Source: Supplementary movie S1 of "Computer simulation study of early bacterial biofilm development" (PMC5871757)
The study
The authors simulate rod-shaped bacteria that elongate, divide and diffuse on a flat surface, and compare the simulated clusters with microscope images of Pseudomonas putida microcolonies.

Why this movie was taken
It records early surface growth of the attachment-proficient wild-type strain KT2442. A cell associated with the bottom of a polystyrene microtiter well, overlaid with LB, was followed at room temperature without shaking. Phase contrast, inverted microscope, 40X objective, single greyscale panel; no fluorescent marker or colour code. Stated timing is one image every 2 min for 270 min; the file has more frames than this implies, so time per frame is uncertain. No clock or scale bar is visible in the two frames checked.

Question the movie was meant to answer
How do the cells descended from a surface-associated bacterium become arranged on the surface over time?

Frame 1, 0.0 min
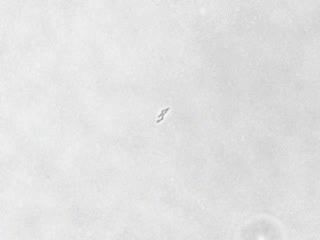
The system is a newly founded microcolony of *Pseudomonas putida*, a rod-shaped soil bacterium growing on polystyrene under nutrient-rich LB. Each rod elongates along its own axis and divides across the middle, so sisters start out end to end. What happens next depends on how firmly they hold the plastic. In other work on this species, the large surface adhesin LapA anchors cells, high cyclic-di-GMP keeps LapA on the cell surface, and flagella help cells reach the surface or leave it. FleQ regulates flagellar and adhesion genes, which is why a ∆fleQ strain makes a useful comparison; the frame alone cannot show which strain this is. The experiment asks whether growth, pushing, sliding and adhesion keep descendants packed, align them or let them spread.

The founder has apparently already divided, because the one clear group is a compact, staggered cluster of probably three to five short rods, roughly sharing one long axis. The sisters have stayed together but no longer form a simple chain; they have probably slipped partly alongside one another, although separate cells settling together cannot be excluded. The surrounding plastic, including the enlarged area, carries no clearly recognisable attached cells, so colonisation is at its very beginning and there is ample free surface for growth.

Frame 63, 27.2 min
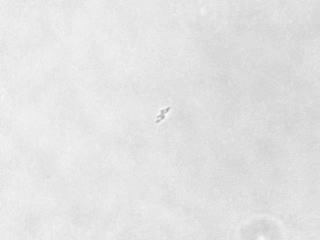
The rods are probably elongating in place, and the microcolony is expanding only slowly. The cluster has become slightly longer at both ends, by roughly a tenth, and perhaps a little wider, while staying centred on the same spot with the same diagonal axis. That is what wall growth along each rod would produce if neighbours push one another outward while adhesion resists sliding. No rod leaves or swings away, so the group is held firmly enough to withstand Brownian jostling, whether by the plastic, by cell-to-cell contacts or by both.

The rods now look more distinctly segmented, which could mean that septa are forming or that sisters are separating. A slight change in focus could give the same look, so I would not count a division yet. No newcomer stays attached to the surrounding plastic, so the expansion comes from growth within the cluster rather than recruitment.

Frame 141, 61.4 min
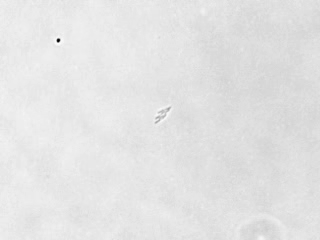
The microcolony is still in an elongation phase, with its rods lengthening while side-by-side neighbours stay nearly parallel. Over this interval the notched, lumpy group gradually resolves into probably four or five longer, slanting rods in a staggered stack. The whole group lengthens by only about another tenth, as expected if growing rods extend alongside one another rather than pushing a single chain apart. Wall synthesis along the rod sides probably drives this, and contact between neighbours keeps them aligned. I see no clear new division, and the smoother rods weaken my earlier suggestion that the segmented look meant septa.

The cluster keeps its position and axis while a loose particle nearby wanders several cell lengths, which supports real anchoring to the plastic. One separate rod, probably a swimming or drifting bacterium, appears around 44 min but is gone by 50 min. It did not settle lastingly, so expansion still comes from resident cells.

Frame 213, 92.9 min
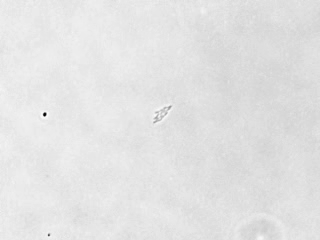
The microcolony is still growing slowly, but the strict side-by-side order of its rods is starting to loosen. Until about 82 min the slanting rods lengthen while staying nearly parallel. By 88 to 93 min some are tilted against their neighbours, and small gaps open inside the group, giving a mesh-like arrangement. Rods that elongate while adhesion resists sliding probably build up compression, which they relieve by pivoting or buckling. Recent divisions whose daughters have hinged apart at their new poles would look similar, and individual septa cannot be resolved here; a slight focus change may also sharpen the gaps.

The group gains only about a tenth in length and broadens slightly on one flank, so growth is modest for rich medium, perhaps because of room temperature or a lingering lag. Its position and overall axis hold and no rod departs, so the rearrangement is local, within an anchored group. No bacterium has joined it.

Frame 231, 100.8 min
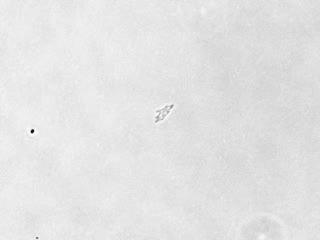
The microcolony is keeping its newly loosened arrangement, with little measurable growth over these eight minutes. The tilted rods and the gaps between them persist from frame to frame, so the mesh-like pattern is probably a real rearrangement and not a passing focus change. One rod end on the flank may stick out slightly further, as if continued elongation were prying it away from its neighbours, but the change is close to the limit of resolution. The group's overall length is nearly unchanged, and I can identify no new septum or separation of daughters.

Two loose particles drift several rod widths or more in roughly the same direction, suggesting gentle movement of the liquid, yet no rod is carried away with them. The cluster's own tiny shift goes the opposite way and is probably stage drift, so attachment to the plastic still looks intact. The pivoting therefore probably happens while some contacts hold, although which rods are anchored, and by what adhesin, cannot be seen. No bacterium has joined.

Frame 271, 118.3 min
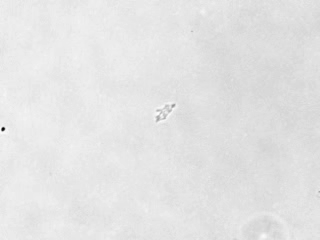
The microcolony keeps its loosened, anchored arrangement and now grows mainly sideways. Its length rises by only about 4% in these 17 minutes, while its width rises by roughly a fifth as rods on the upper flank are pushed outward and the gaps behind them open. Its small shift matches that of the fixed background, so it is stage drift rather than sliding of the cells. The rods have not relaxed back into a parallel stack, which favours pivoting held in place by adhesion, or by contacts between poles, over a brief disturbance. Elongating rods probably lever their neighbours aside because the ends of the group are held.

The rod at the leading tip of the cluster now looks darker and more knob-like. It could be pinching off a daughter or lifting slightly off the plastic, but a focus change would look similar, so I would not count a division.

The loose particle keeps wandering irregularly away while no rod leaves. Two small specks appear only in the last frame, too briefly to count as attached bacteria.

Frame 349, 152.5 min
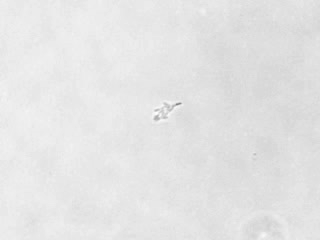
The microcolony turns slowly as it grows, then rearranges abruptly at its leading tip. Until about 151 min it lengthens by only about 6%, but its long axis swings by roughly 9 degrees as the opposite end becomes blunter, darker and shifted to one side. The background does not turn, so unequal outgrowth, or pivoting about a few held contacts, probably causes this. The tilted rods and gaps persist, and so does the knob at the tip.

By 152.5 min a dark, straight rod projects from the tip at an angle to the cluster's axis, adding about a sixth to the group's length. That is too fast for wall growth alone, so a resident rod has probably swung outward while one pole stayed attached. The knob disappears at the same moment, which fits a rod that had been tipped or lying over its neighbour. A daughter hinging at a new division site would look similar; a newcomer landing on the tip is less likely but not excluded.

The remaining rods hold their place, so the cluster still looks anchored. One of the specks noted earlier has vanished and the other probably wanders in and out of focus, so neither shows lasting attachment.

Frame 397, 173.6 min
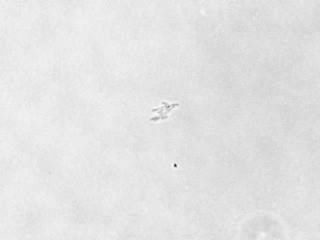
The microcolony loses its projecting dark rod, then spreads by extending rods mainly at its blunt end. The dark rod is present in a single exposure and is gone by 155.2 min, leaving a slender, paler rod at the tip where the knob had been. The knob was therefore probably two cells, overlapping or with one tipped up, and one hung out from the tip before leaving. A visitor touching the tip briefly is possible, and so is a rod that swung back under its neighbours.

In the same exposure the blunt, dark opposite end resolves into a tapered rod. Overall sharpness does not change then, so both ends probably rearranged in the same short interval, perhaps after a jolt to the group. From there the group lengthens by about a tenth by 173.6 min, mostly by outward growth of the tapered rod, while gaps beside it stay open and give a splayed outline. Contacts in the middle seem to hold the group together.

From about 168 min a dark spot develops near the tip and deepens. It may be a rod tipping upward or two rods overlapping; no division is resolvable. The wandering particle comes closer but remains unattached.

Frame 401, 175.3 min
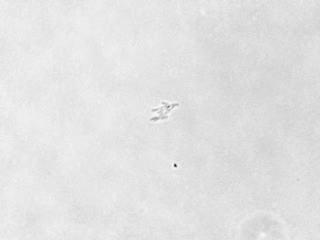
No biological time can be read from this step: the frames repeat a single exposure. The splayed rods at the blunt end, the flank gaps and the dark spot near the tip are the same picture as before, and so is the wandering particle. The stillness therefore says nothing about how firmly the rods hold the plastic, or whether the particle has touched down. Growth over so short a time would be too small to see anyway, since rods that double in an hour or more would lengthen by only about 2%. The dark spot still cannot be assigned to a tipped rod or to overlapping rods.

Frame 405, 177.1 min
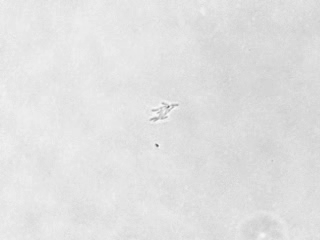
The microcolony stays anchored, and its blunt end now proves to contain at least two rods lying side by side. What looked like one thick, dark rod at 175.3 min shows two closely spaced tips at 176.2 min. Only one new exposure separates these views, and the whole colony becomes sharper in it, including flanks where nothing moves. The fork was therefore probably present already and is revealed by better focus. A small pivot between the two rods cannot be excluded, but neither a sudden release of compression nor a division can be claimed. Two rods packed in parallel here would fit sisters that have slid alongside one another.

The dark spot near the tip remains, so a tipped or overlapping rod is still possible there. The wandering particle moves several rod lengths toward the colony in the same exposure, which rules out lasting touchdown. A distant speck shifts in roughly the same direction, suggesting liquid movement, yet no colony rod is carried along and none joins.

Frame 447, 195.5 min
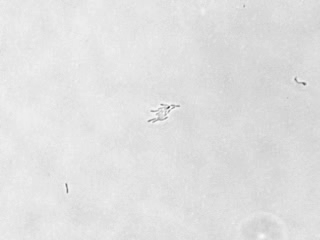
The microcolony keeps spreading slowly by growth, while bacteria from elsewhere reach the plastic nearby. Its rods extend outward at both ends, lengthening the group by about 9%, with no clear division or departure, so elongation against held contacts remains the likely driver. The two rods at the blunt end stay distinct and diverge slightly, though focus sharpens throughout this interval, so only part of the fork need be real splaying.

The spot near the tip becomes much darker, by about 40%, and by 195.5 min it is a short, slanting body darker than any flat rod around it. Its neighbours sharpen far less, so focus alone does not explain it. A cell has probably tipped up or climbed over its neighbours, lengthening the light path through it, although two crossed rods would look similar.

A lone rod appears away from the colony by 184.1 min and stays almost in place while its tilt changes. It is probably tethered loosely, perhaps by one pole, an early and possibly reversible attachment. A bent visitor enters slowly and changes from an arc to a zigzag, probably a short chain of cells hinged at division sites and tumbling near the surface. Neither joins the colony. The wandering particle is gone by 180.1 min.

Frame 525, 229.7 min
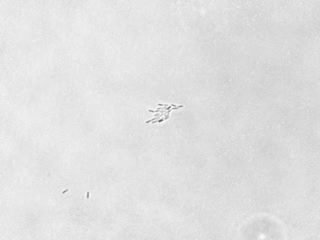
The clearest division so far happens outside the microcolony, where the lone tethered rod becomes two half-length cells. It lengthens by about a fifth, shows a constriction at its middle by about 206 min and kinks there, so the septum was probably closing. By 223.5 min the daughters are separate and angled apart. By 226.2 min one lies more than three cell lengths from the other, so it briefly lost its hold and drifted or swam. In the next exposure it is still within one cell length of that new spot but has rotated, so it has probably tethered again. A newcomer replacing it is possible.

In the microcolony, the daughters appear to stay together. The group lengthens by roughly a tenth, and its outer rods now look like short cells placed end to end, which suggests recent divisions, though sharper focus could exaggerate the breaks. On the lower flank a second dark spot forms from about 200 min and stretches into a short dark rod, while the first dark body near the tip lengthens and pales. Both could be raised cells that grow or tilt down toward the plastic; crossed rods remain possible.

The bent chain tumbles through changing shapes, drifts past and leaves view, so it never attached.

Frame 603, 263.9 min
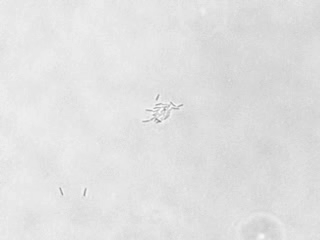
The two lone daughters are growing as separate founders, each pivoting near a fixed attachment. Both stay within about half a cell length of the same spots while their angles swing, the first by up to about 90 degrees, which suggests loose tethering, perhaps by a pole. Each lengthens by a little under a third in 34 minutes, a doubling time of about an hour and a half.

A dark rod near the colony's tip disappears at 236.7 min, and in the same exposure a rod of similar length appears on bare plastic about two cell lengths away, just off the upper flank. A raised or loosely held daughter has therefore probably slipped free and reattached, though a newcomer arriving at that moment is possible. It then keeps its place and its angle to within about five degrees while growing by about a quarter, so it is held more firmly than the lone pair.

The rest of the group stays together and lengthens by about a tenth, mainly at the blunt end, and its outer rods splay further, probably from elongation against held contacts. The dark lower-flank rod changes angle and finally appears crossed with a neighbour, favouring overlap, with one cell partly off the plastic.

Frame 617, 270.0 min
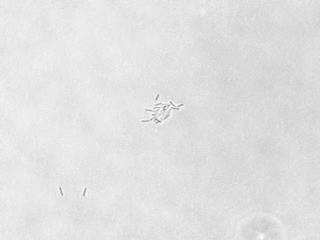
The microcolony ends the movie still anchored and growing slowly, with one local rearrangement in its crowded interior. A small dark spot between the inner rods becomes a larger, hooked mark by 267.8 min and persists to 270.0 min. A short rod has probably tipped or been squeezed partly off the plastic by growing neighbours, although overlapping rods or a slight focus change could look similar. The crossed rods on the lower flank also persist, which supports overlap there.

The outer rods hold their splayed arrangement, and the blunt end reaches only marginally further out, as expected in six minutes. The rod off the upper flank stays put, while the two lone daughters change angle slightly at fixed sites, consistent with loose tethering. I see no clear division, departure or arrival.

Over the movie, most descendants appear to have stayed together, shifting from a near-parallel stack to an open, splayed cluster, probably through elongation, pivoting and retained contacts.

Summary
The system is a *Pseudomonas putida* microcolony in which rods lengthen and divide while held near the plastic and one another. Adhesion and neighbour contacts probably turn growth into pushing and pivoting. At 0.0 min about three to five rods form a compact, nearly parallel group. They lengthen in a staggered stack until about 82 min, then tilt and open gaps by 92.9 min, and by 118.3 min the group is broadening. A dark rod projects from the tip in one exposure at 152.5 min and is gone by 155.2 min, so it was probably a lost daughter or a brief visitor. Rods splay at both ends by 195.5 min. By 270.0 min the group is a little over twice its starting length and contains roughly fifteen to twenty rods, so divisions have occurred although few could be timed. Most growth is internal. A rod that appears off the flank at 236.7 min does so just as a dark rod vanishes from the colony, so it is probably a relocated daughter. Elsewhere, a lone rod present from 184.1 min separates into two by 223.5 min. A new image appears only every 2.6 min on this time scale; if the stated 2-minute interval is right, all times and doubling times here are about a quarter too long.

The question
The movie answers the question largely. Descendants mostly stay in one cohesive group, which changes from a near-parallel stack (0.0 to about 82 min) to an open mesh (92.9 min) and then a loose, splayed cluster with outward-pointing rods (173.6, 195.5 and 270.0 min). This fits elongation and pivoting under partial anchoring, but forces and adhesins are not visible. In the companion movie of the ∆fleQ strain, pairs of sisters soon wander apart and about fifteen rods end scattered across the field, so the cohesion here fits the attachment-proficient wild type named in the caption. In other work, wild-type cells and cells with a disabled flagellar motor were mostly immobilised on polystyrene, *fleQ* mutant cells were not, and FleQ raised *lapA* promoter activity (PMC5026340). That points to adhesion rather than lack of swimming, though this is one movie per strain. The start already contains several cells, and individual lineages cannot be followed.

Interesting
First, the cluster's long axis turns by about 27 degrees between 0.0 and 270.0 min, mostly between about 100 and 185 min, while the background does not turn. I am confident of the turn. Unequal outgrowth at the two ends, or pivoting about a few anchors, could cause it; in *Escherichia coli* and *P. aeruginosa*, adhesion concentrated at old poles drives daughter rearrangements (PMC5856753). Tracking fluorescent cells beside fixed beads would separate these.

Second, daughters can let go and take hold again. One lone sister ends more than three cell lengths away by 226.2 min and then swings near one spot, whereas the rod off the colony's flank stays rigidly in place. Attachment strength may differ between cells or change with time. Confidence is moderate, because either could be a newcomer. Lineage tracking with labelled LapA and flagella, and a *lapA* mutant, would test this.

Third, dark spots arise at the crowded colony's edge and interior (173.6, about 205 and 267.8 min), and the first two stretch into dark rods. Growth pressure may tip cells up over their neighbours, beginning a second layer; the first may then have slipped free at 236.7 min. Confidence is low to moderate, since crossed rods would look similar. Confocal z-stacks of membrane-stained cells would show tilt, and changing adhesion would test whether anchoring promotes it.

